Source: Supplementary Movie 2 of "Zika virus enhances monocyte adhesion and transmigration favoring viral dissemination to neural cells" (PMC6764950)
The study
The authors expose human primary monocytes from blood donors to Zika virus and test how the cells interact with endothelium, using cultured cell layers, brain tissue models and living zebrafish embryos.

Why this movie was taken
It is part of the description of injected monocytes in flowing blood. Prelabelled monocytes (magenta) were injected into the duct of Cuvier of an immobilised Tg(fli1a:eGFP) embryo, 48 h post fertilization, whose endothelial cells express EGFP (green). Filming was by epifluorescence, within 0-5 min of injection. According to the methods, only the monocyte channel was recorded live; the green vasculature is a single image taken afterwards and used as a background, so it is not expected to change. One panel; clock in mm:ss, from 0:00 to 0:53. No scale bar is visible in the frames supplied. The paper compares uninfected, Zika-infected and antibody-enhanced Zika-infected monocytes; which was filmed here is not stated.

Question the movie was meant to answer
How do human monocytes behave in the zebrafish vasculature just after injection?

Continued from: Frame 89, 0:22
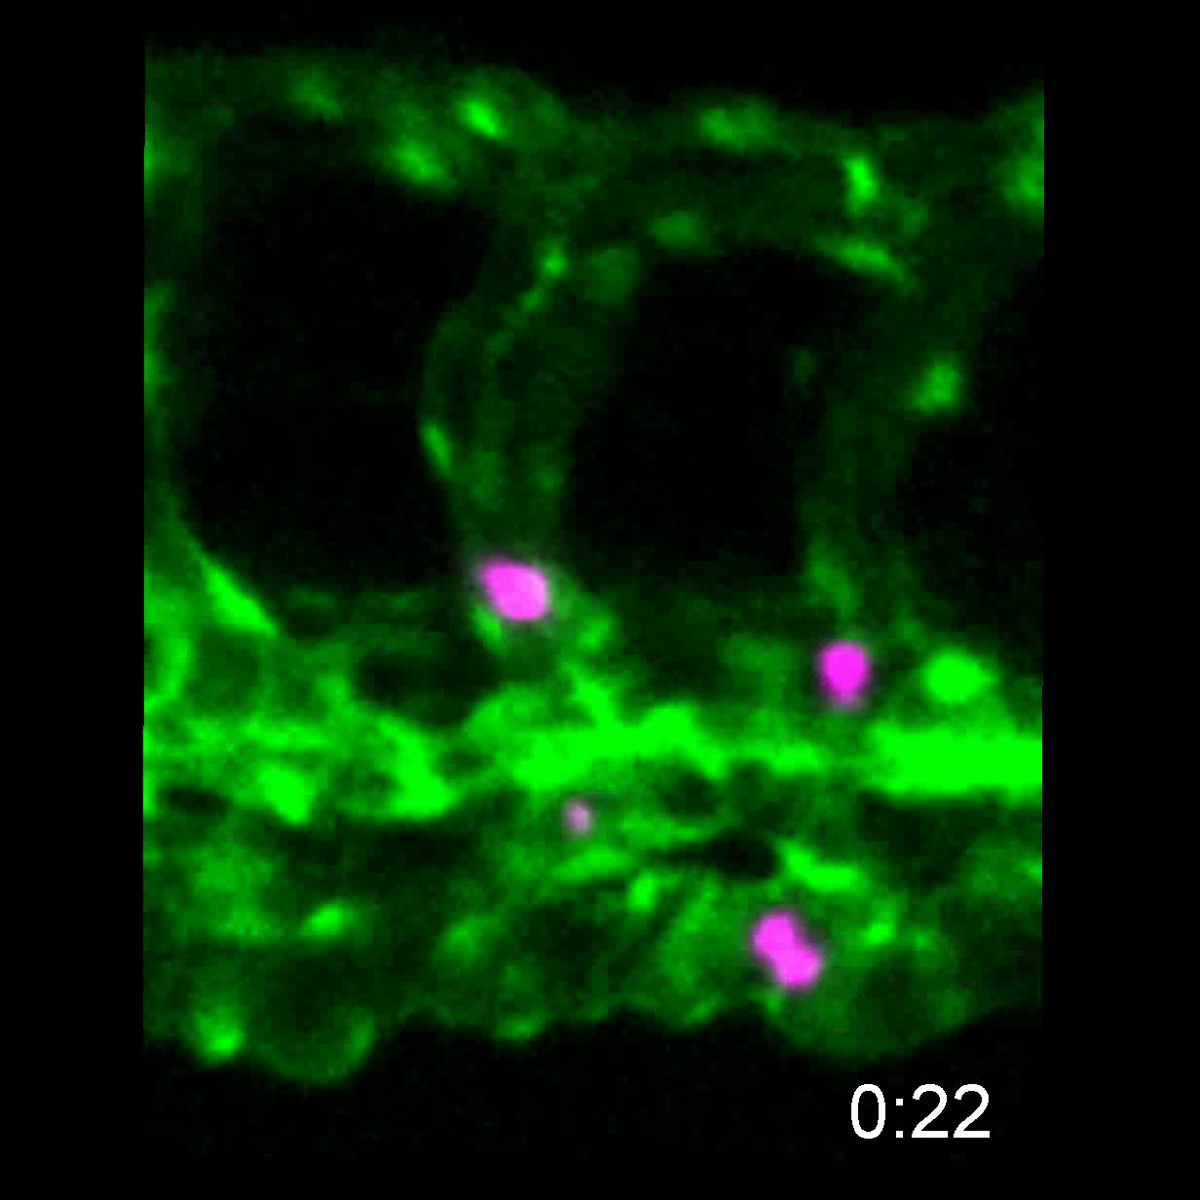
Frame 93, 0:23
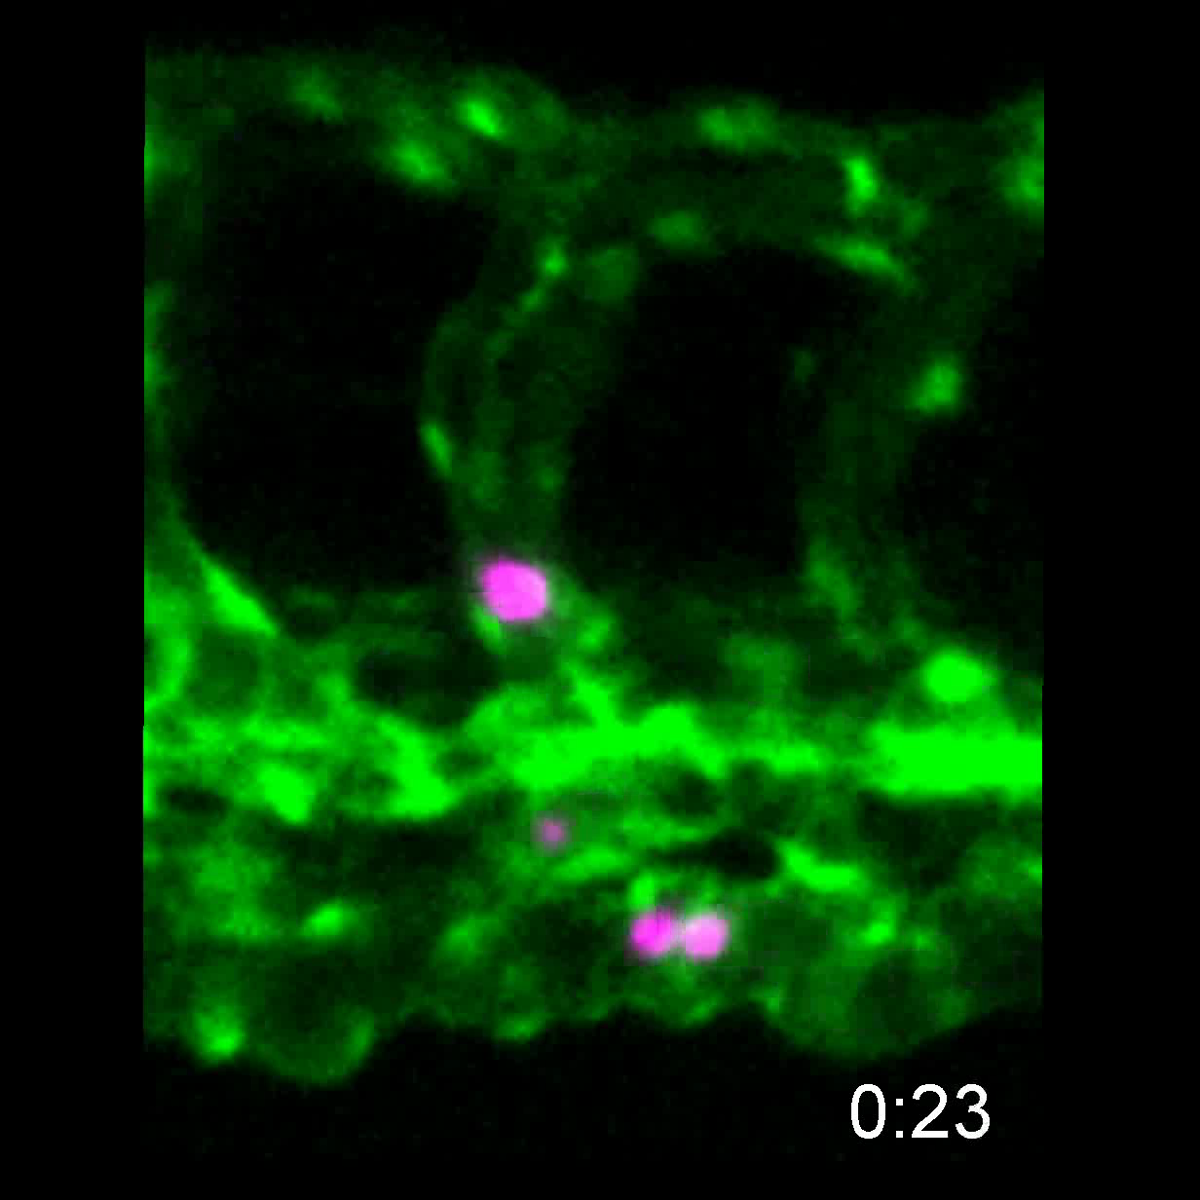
The arterial monocyte was not captured at the root: it surges away tailward, covering over half an intersegmental spacing in a quarter second, roughly 150 µm/s on the assumed somite size. The leading plexus monocyte streaks headward at the same moment, as a shared pulse of blood would predict.

Both plexus monocytes then slow to about 5–15 µm/s, and a clear gap opens between them before the follower catches up and they touch again. They are therefore probably separate cells sharing a channel, so my "true doublet" now looks wrong, although a stretchable tether remains possible. Their slow phase lasts over half a second. Zebrafish hearts at this age usually beat two to three times per second, so a single diastolic lull is a weak explanation. Rolling or a tight passage could contribute, but no arterial cell remains to report the flow.

The small body drifts some 5 µm headward and ventrally, consistent with a slow venous side channel. The held pair stays put.

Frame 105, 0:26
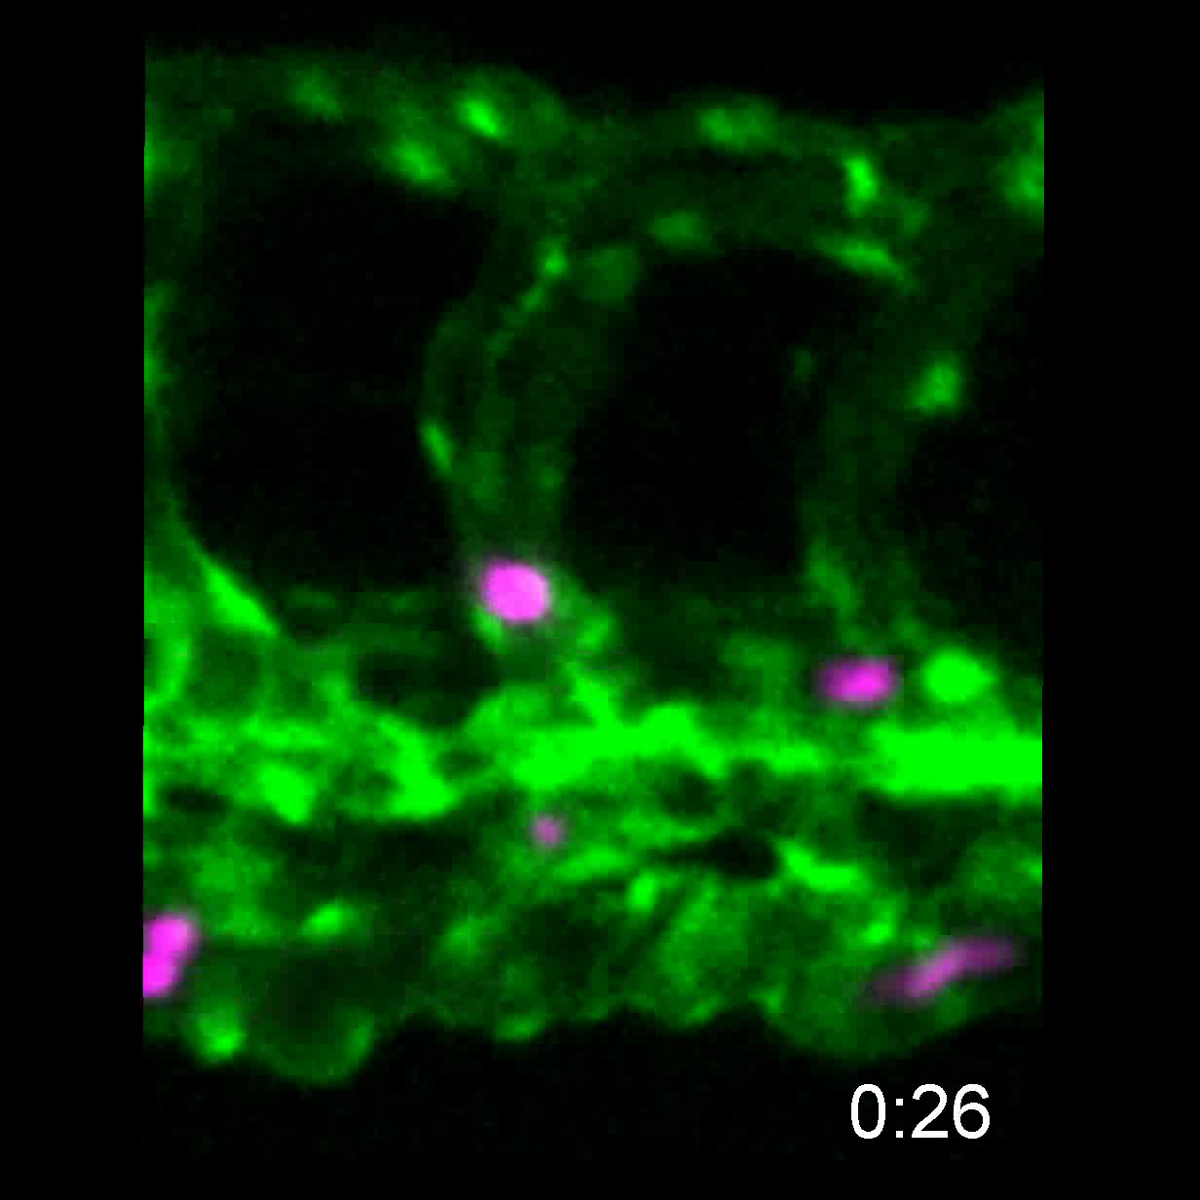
The venous plexus carries its two monocytes out of their slow stretch in rhythmic jumps, without capturing them. They creep headward at about 20 µm/s or less for another half second, surge to about 80 µm/s on the assumed somite size, then advance in further jumps about three-quarters of a second apart, dropping to roughly 10–25 µm/s between them as they leave. That regularity suggests the heart sets their pace. Hearts at this age beat nearer 2.7 times per second (PMC10721208), but so fast a beat, sampled four times per second, could appear as this slower rhythm. The preceding slow phase outlasts one such interval, so a tight channel or brief rolling probably contributed there.

The pair merges into one disc, separates with a clear gap, rejoins and swings from lying along the channel to nearly across it. That bounded parting and tumbling makes a loose tether more plausible than I allowed, though independent cells in eddying flow could do the same.

A new arterial monocyte passes below the held pair at roughly 200 µm/s. The pair stays put and unspread, the third cell now held for about sixteen seconds. As the plexus pair makes its last jump, another monocyte streaks into the plexus's tailward end. The small body has nearly stopped, suggesting lodging, adhesion or stagnant flow rather than steady drift.

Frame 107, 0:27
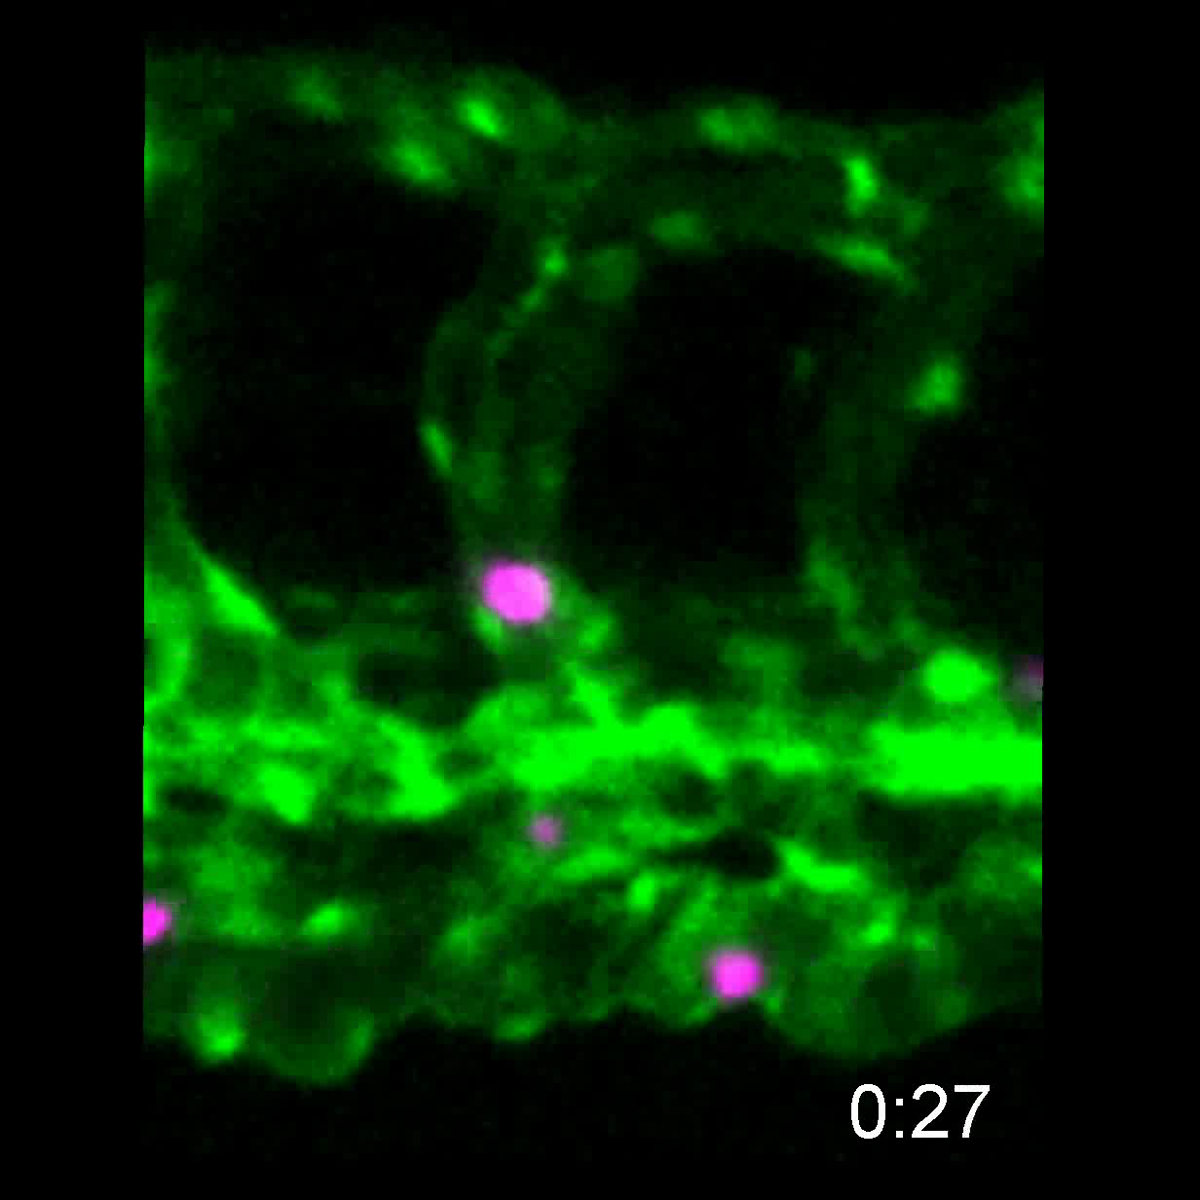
The plexus receives another single monocyte, which the venous stream carries headward and then slows while arterial transport continues. The newcomer first streaks along the ventral channel at about 140 µm/s on the assumed somite size, then drops to roughly 30 µm/s and appears as a round disc about 10 µm across. Its length was therefore motion during the exposure, not spreading.

The arterial monocyte meanwhile passes the next intersegmental root at some 65 µm/s and keeps at least that pace as it leaves tailward. Because the two sides are out of step, a shared heartbeat lull alone does not readily explain the venous slowing. A delayed, damped pulse, a wider or curving channel, or brief wall contact could. Capture is not shown, since the newcomer still moves.

The earlier pair is drifting slowly out of the segment headward, one cell now lost from view. The held pair remains unspread, about seventeen seconds for the third cell, and the small body barely moves, favouring lodging, adhesion or stagnant flow.

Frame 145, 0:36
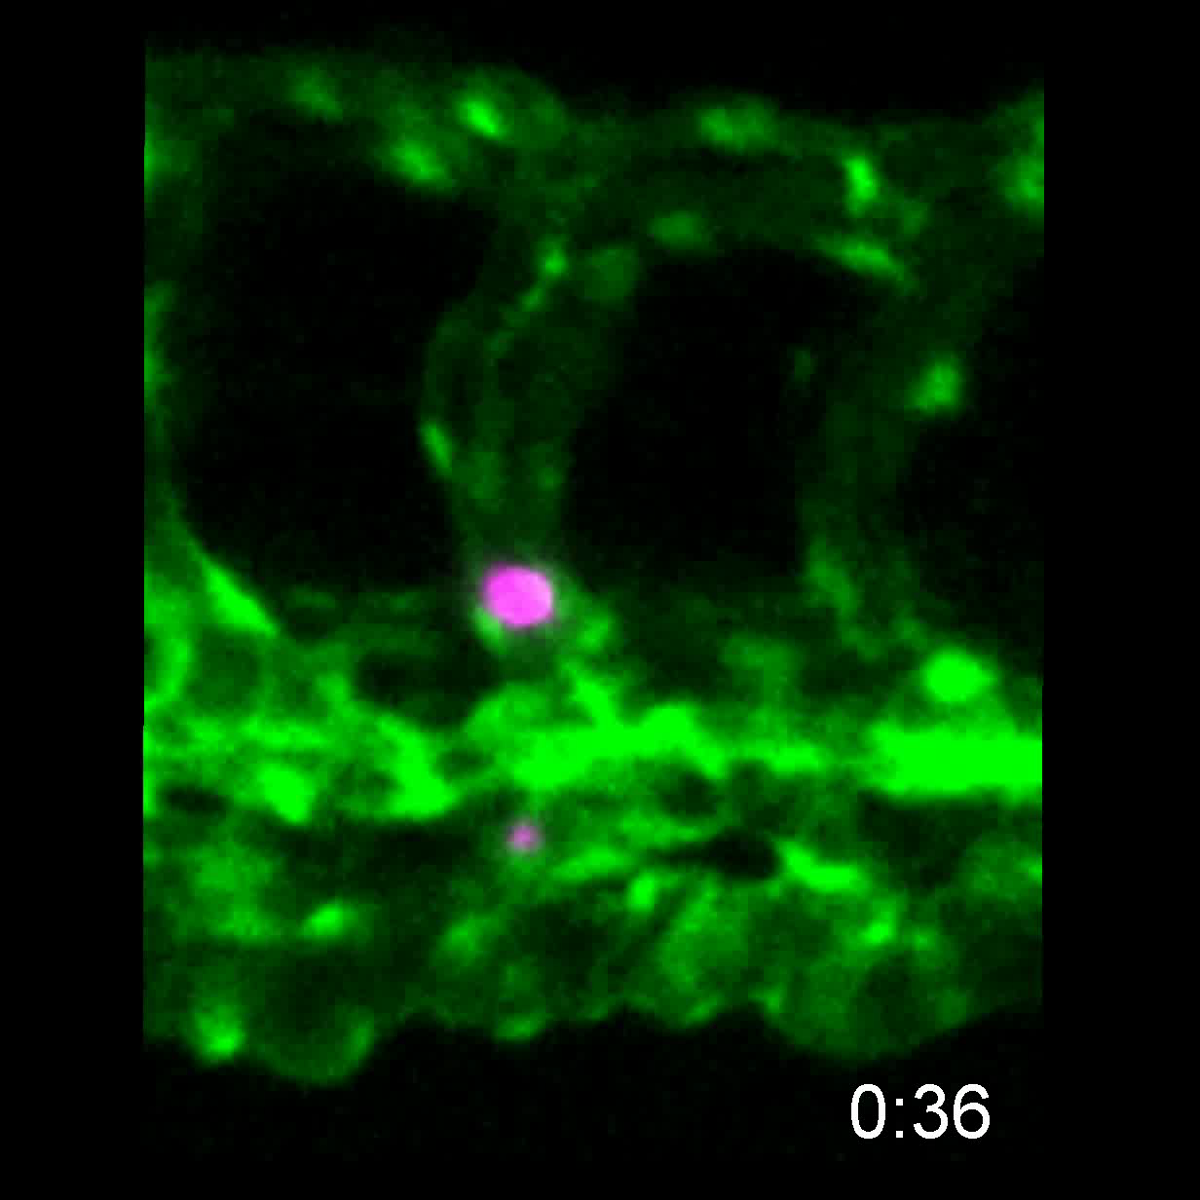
The tail segment now keeps only its slow or stopped cells, while the free monocytes have been cleared. The single plexus monocyte keeps to about 40 µm/s for another half second, then accelerates past 200 µm/s on the assumed somite size and is gone headward by 0:28, so it was not captured. Another monocyte crosses the whole visible plexus in about a second at 0:30–0:31, at roughly 130–250 µm/s and without lingering. Venous blood can therefore carry these cells about as fast as arterial blood, so the earlier slow stretches were local or temporary. No free monocyte is seen from 0:32 to 0:36; supply may have lapsed, but nothing then reports the flow.

The held pair stays in the intersegmental mouth, the third cell for about 26 seconds and its companion for about 16. Neither visibly spreads or crawls, so firm adhesion and wedging remain unresolved.

The small body creeps only 4–5 µm headward over nine seconds, decelerating almost to a stop. At about 0.5 µm/s, this fits weak flow pushing a lodged or loosely tethered cell or fragment; active crawling would usually be slower.

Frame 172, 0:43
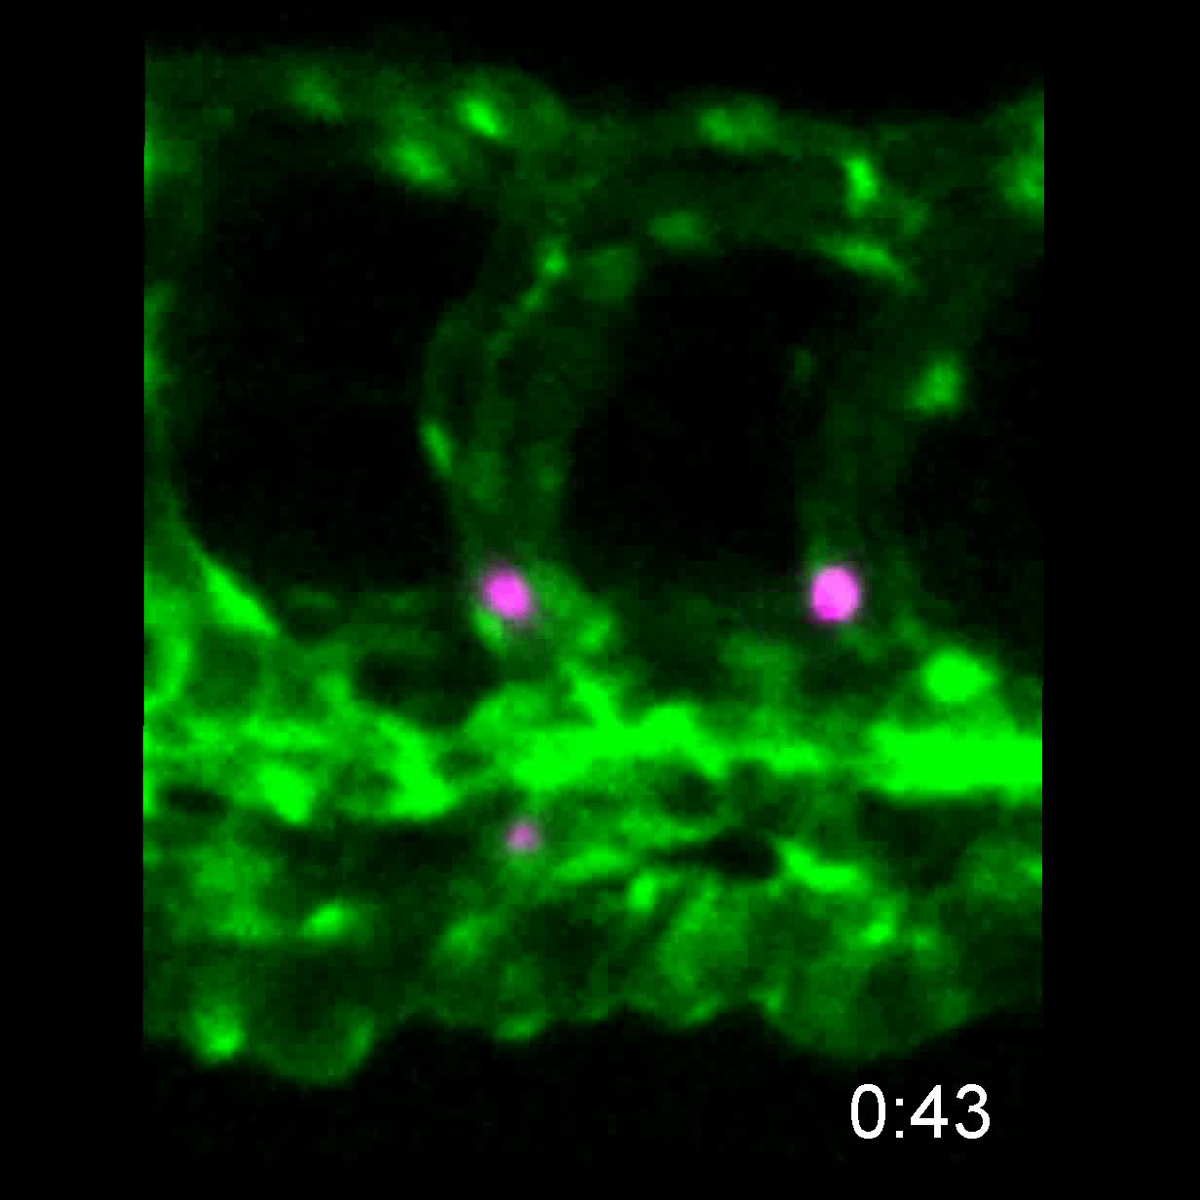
One monocyte of the held pair has come loose and re-entered the artery, so at least one arrest was reversible. The pair's oval outline lengthens slightly by 0:40. By 0:41 a tilted, slightly dimmer cell remains in the intersegmental mouth while a round, brighter one lies just tailward. The one left behind resembles the fourth monocyte as it descended and the escaping one resembles the third, so the third probably left, after about 30 seconds.

Release without visible spreading fits weak adhesion giving way or a cell working free of a loose wedge; it argues against firm arrest of that cell. The freed monocyte keeps to the artery's dorsal side and averages only about 20 µm/s on the assumed somite size. It moves in jerks some three-quarters of a second apart, like the earlier pulsed transport, and almost halts between them. Earlier monocytes carried freely in the artery kept above about 50 µm/s, so these near-halts suggest repeated wall contact more than smooth rolling. Weaker flow could do the same, since no other arterial cell is visible for comparison.

By 0:43 the cell is turning into the next mouth, which may catch it, but one view cannot show capture. The small body no longer moves measurably, supporting lodging, adhesion or stagnant flow.

